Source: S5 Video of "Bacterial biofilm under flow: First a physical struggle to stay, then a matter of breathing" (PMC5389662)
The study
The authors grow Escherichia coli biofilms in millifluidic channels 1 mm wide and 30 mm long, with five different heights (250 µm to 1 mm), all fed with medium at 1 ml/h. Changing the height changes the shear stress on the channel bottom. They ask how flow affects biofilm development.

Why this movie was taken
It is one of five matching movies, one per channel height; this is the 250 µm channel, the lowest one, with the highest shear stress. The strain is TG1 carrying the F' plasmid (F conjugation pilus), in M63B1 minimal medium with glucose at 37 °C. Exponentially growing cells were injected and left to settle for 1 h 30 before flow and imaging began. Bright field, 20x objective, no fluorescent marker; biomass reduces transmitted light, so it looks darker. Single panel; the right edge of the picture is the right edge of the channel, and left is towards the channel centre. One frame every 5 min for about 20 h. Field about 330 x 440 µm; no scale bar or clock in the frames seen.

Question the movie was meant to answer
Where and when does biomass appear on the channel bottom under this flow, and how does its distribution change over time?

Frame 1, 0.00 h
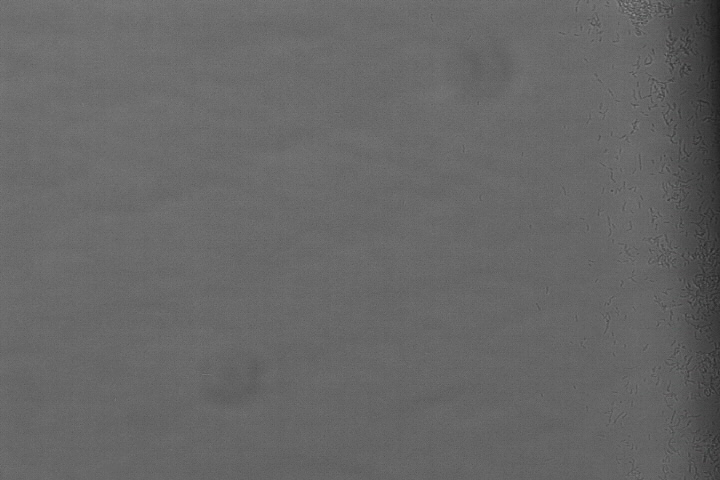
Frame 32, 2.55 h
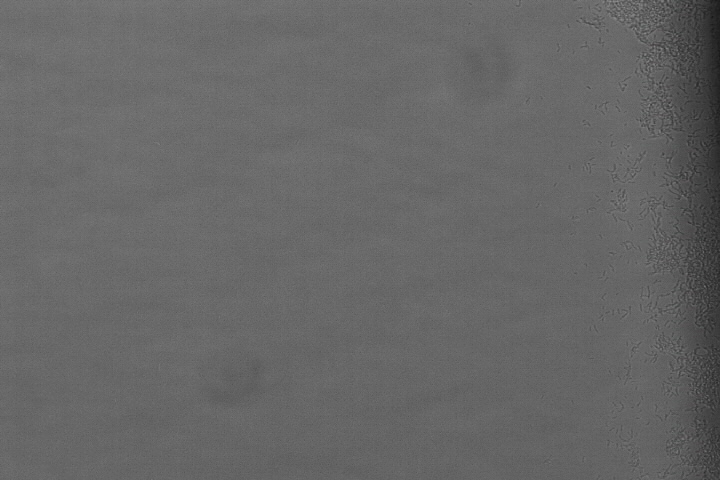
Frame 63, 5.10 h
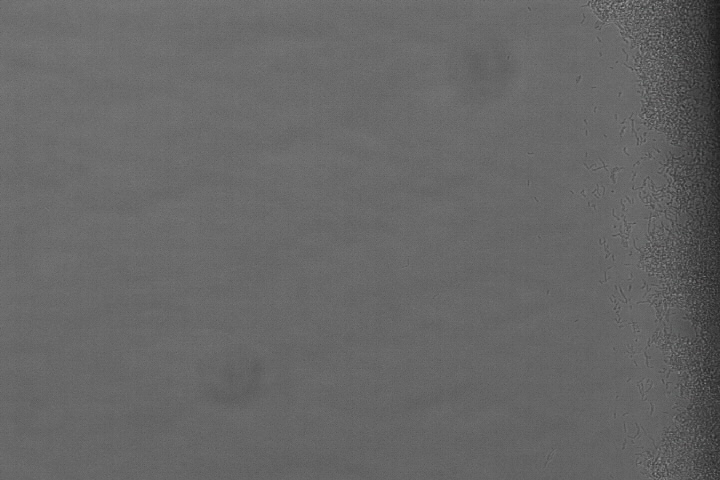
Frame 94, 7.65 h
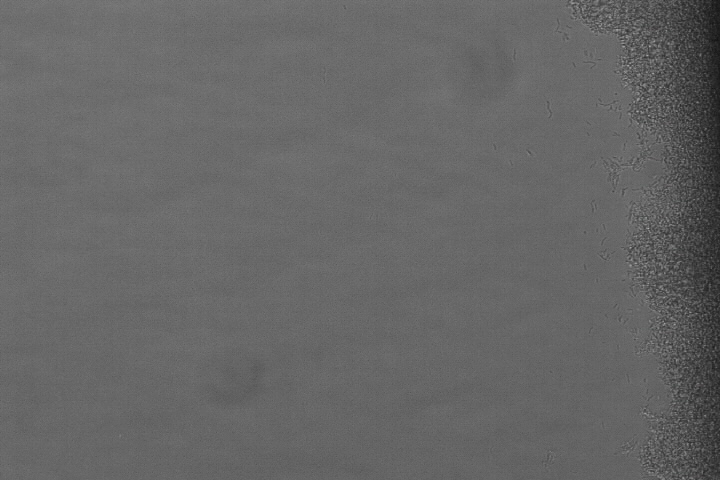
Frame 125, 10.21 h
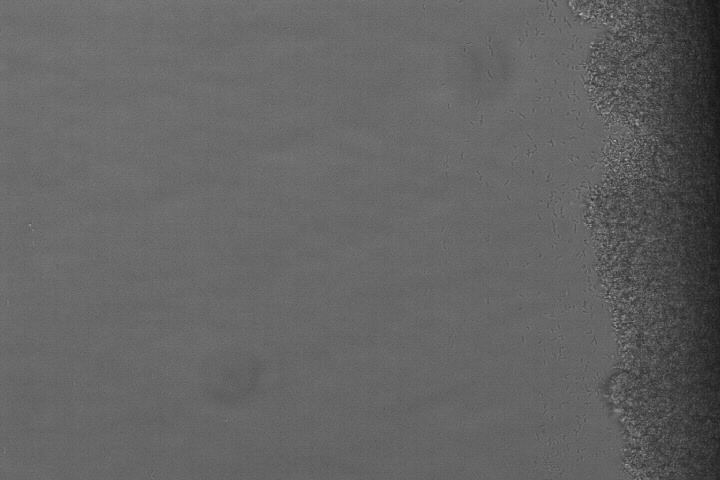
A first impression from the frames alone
Inner floor is filled by a coherent front from the side wall; local microcolonies almost never establish there. Frames: founders crowd near the wall, fuse into a band by about 5 h, and the band advances to about 290 µm from the wall by 20 h. The floor ahead gains only scattered rods and a few small clusters, all overrun or dwindling. Known: in a wide shallow duct, shear on the floor falls toward the corners. Inference: attached neighbours let the mass cross floor where single cells or their daughters are not retained, so shear may control founding much more than expansion. Seeding was already uneven at 0 h, so shear is not isolated as the cause.

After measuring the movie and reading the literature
Biofilm spreads from sheltered wall across bare floor
In the shallowest channel the bacteria settle along the slow-flowing side wall, and the attached mass then creeps across the faster-flowing floor where no lasting colony was seen to start on its own; the source paper already reports and measures this.

Two limits come first. The movies never change flow at a fixed channel height, and the first frame already shows a nearly bare inner floor, so they cannot by themselves prove that shear is the cause. The main finding is also not new: the source paper describes it and cites this very movie.

What is seen is clear. Bacteria crowd along the side wall, where the calculated floor shear is lowest. The attached mass then crosses the floor as one front, from about 40 µm at 9.9 h to 290 µm at 20 h, at about 26 µm/h. Beyond about 147 µm from the wall, ahead of the front, isolated rods land but do not stay. My first detector found none in 73 of 73 bin-frames, but a later check showed that it misses about half of real rods. A more sensitive setting, finding 257 of 294 pasted rods, gave 66 object tracks, and 0 of 66 lasted an hour. Closer to the front, rods became more common before it arrived, and one small cluster was swept off at frames 116-117. So the first reader's observation holds, but 'all overrun or dwindling' is too strong.

Of four other movies, the 350 µm channel also forms a front, while the 500, 750 and 1000 µm channels fill from colonies spread over the floor. That is the order expected if shear limits founding. Independent support comes from the paper: a threshold near 11 mPa, a lag that lengthens with shear, and a 500 µm channel at doubled flow with its limit at 11 mPa. Uneven seeding and washout of secreted molecules remain possible contributors.

The further claim, that shear matters much less for expansion, is only partly supported. Front speed stays nearly constant as bare-channel shear rises, as the paper also plots (529 and 513 µm/day). But the paper calculates a strip below 10 mPa beside the front, so the edge may never meet the high shear. The role of neighbours or pili was not tested. The 350 µm front slowed late, around an abrupt rearrangement.

One detail is not in the text I read. At 350 µm, cells and small clusters return ahead of the front after about 10 h, exceeding their starting density. More shed cells, a changed surface or reduced flow could each explain it. It is one movie, the 250 µm movie shows nothing comparable, and local flow was not measured. Searches found related shear studies but nothing closer than the source paper.

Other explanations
1) Uneven seeding. For: the inner floor at 250 µm is nearly bare at frame 1. Against: equal cell number injected per channel (paper); at 350 µm cells are present floor-wide at frame 1 and thin to about 2-6 per 1e4 µm2 by 6-8 h; limit moves with flow rate in S5 Fig d. Cannot be excluded for this one movie. About 10% alone, 30% as contributor.
2) Nutrient or oxygen gradient favouring the wall. Glucose is in excess and empty-channel oxygen was similar in the 1 mm and 250 µm channels, per the paper. About 5% as main cause.
3) Washout of secreted conditioning molecules rather than force. Raised by the paper; scales with flow and is not separable here. About 15% as contributor.
4) Missed inner-floor cells. The first detector did miss about half of pasted rods (149 of 294 found); the more sensitive setting still gave 0 of 66 lasting tracks. About 3%.

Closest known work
PMC5389662 (source; opened and read): same movie, same front, same founding-versus-spreading idea, more channels and at least three repeats. Nothing in the main finding is left as new. My speed (634 µm/day) exceeds its 529±10 µm/day; the front definitions differ.
PMC6637047 (opened, passages): S. aureus tower formation occurs in a narrow range of wall shear; shared idea that shear sets early colony formation; different species and no advancing front in the passages read.
PMC9307998 (opened, keyword passages): E. coli millifluidic biofilms and motility; no advancing front in the passages returned.
PMC9380405, PMC3856045, PMC9055050, PMC11735801: seen only as search abstracts; flow and biofilm studies, none describing this front in the abstract text shown.

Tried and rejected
Dark-edge threshold as a measure of the band before about 8 h: it reads the wall shadow; not used.
First rod detector as proof of an empty floor: it missed about half of pasted rods; replaced by the more sensitive one.
Front speed as evidence that expansion resists shear: bare-channel shear is not the shear at the moving edge; claim withdrawn.
A shared flow glitch at 9.5 h explaining the late cells at 350 µm: 250 µm jump is at frames 116-117; the 350 µm movie has a weak flag at frame 114 (1.39-fold) and low rod overlap at 113, but counts climb only from about frame 123. Not supported, not excluded.
First reader's 'all overrun or dwindling': one cluster was swept away, and rods near the front increased before it arrived.

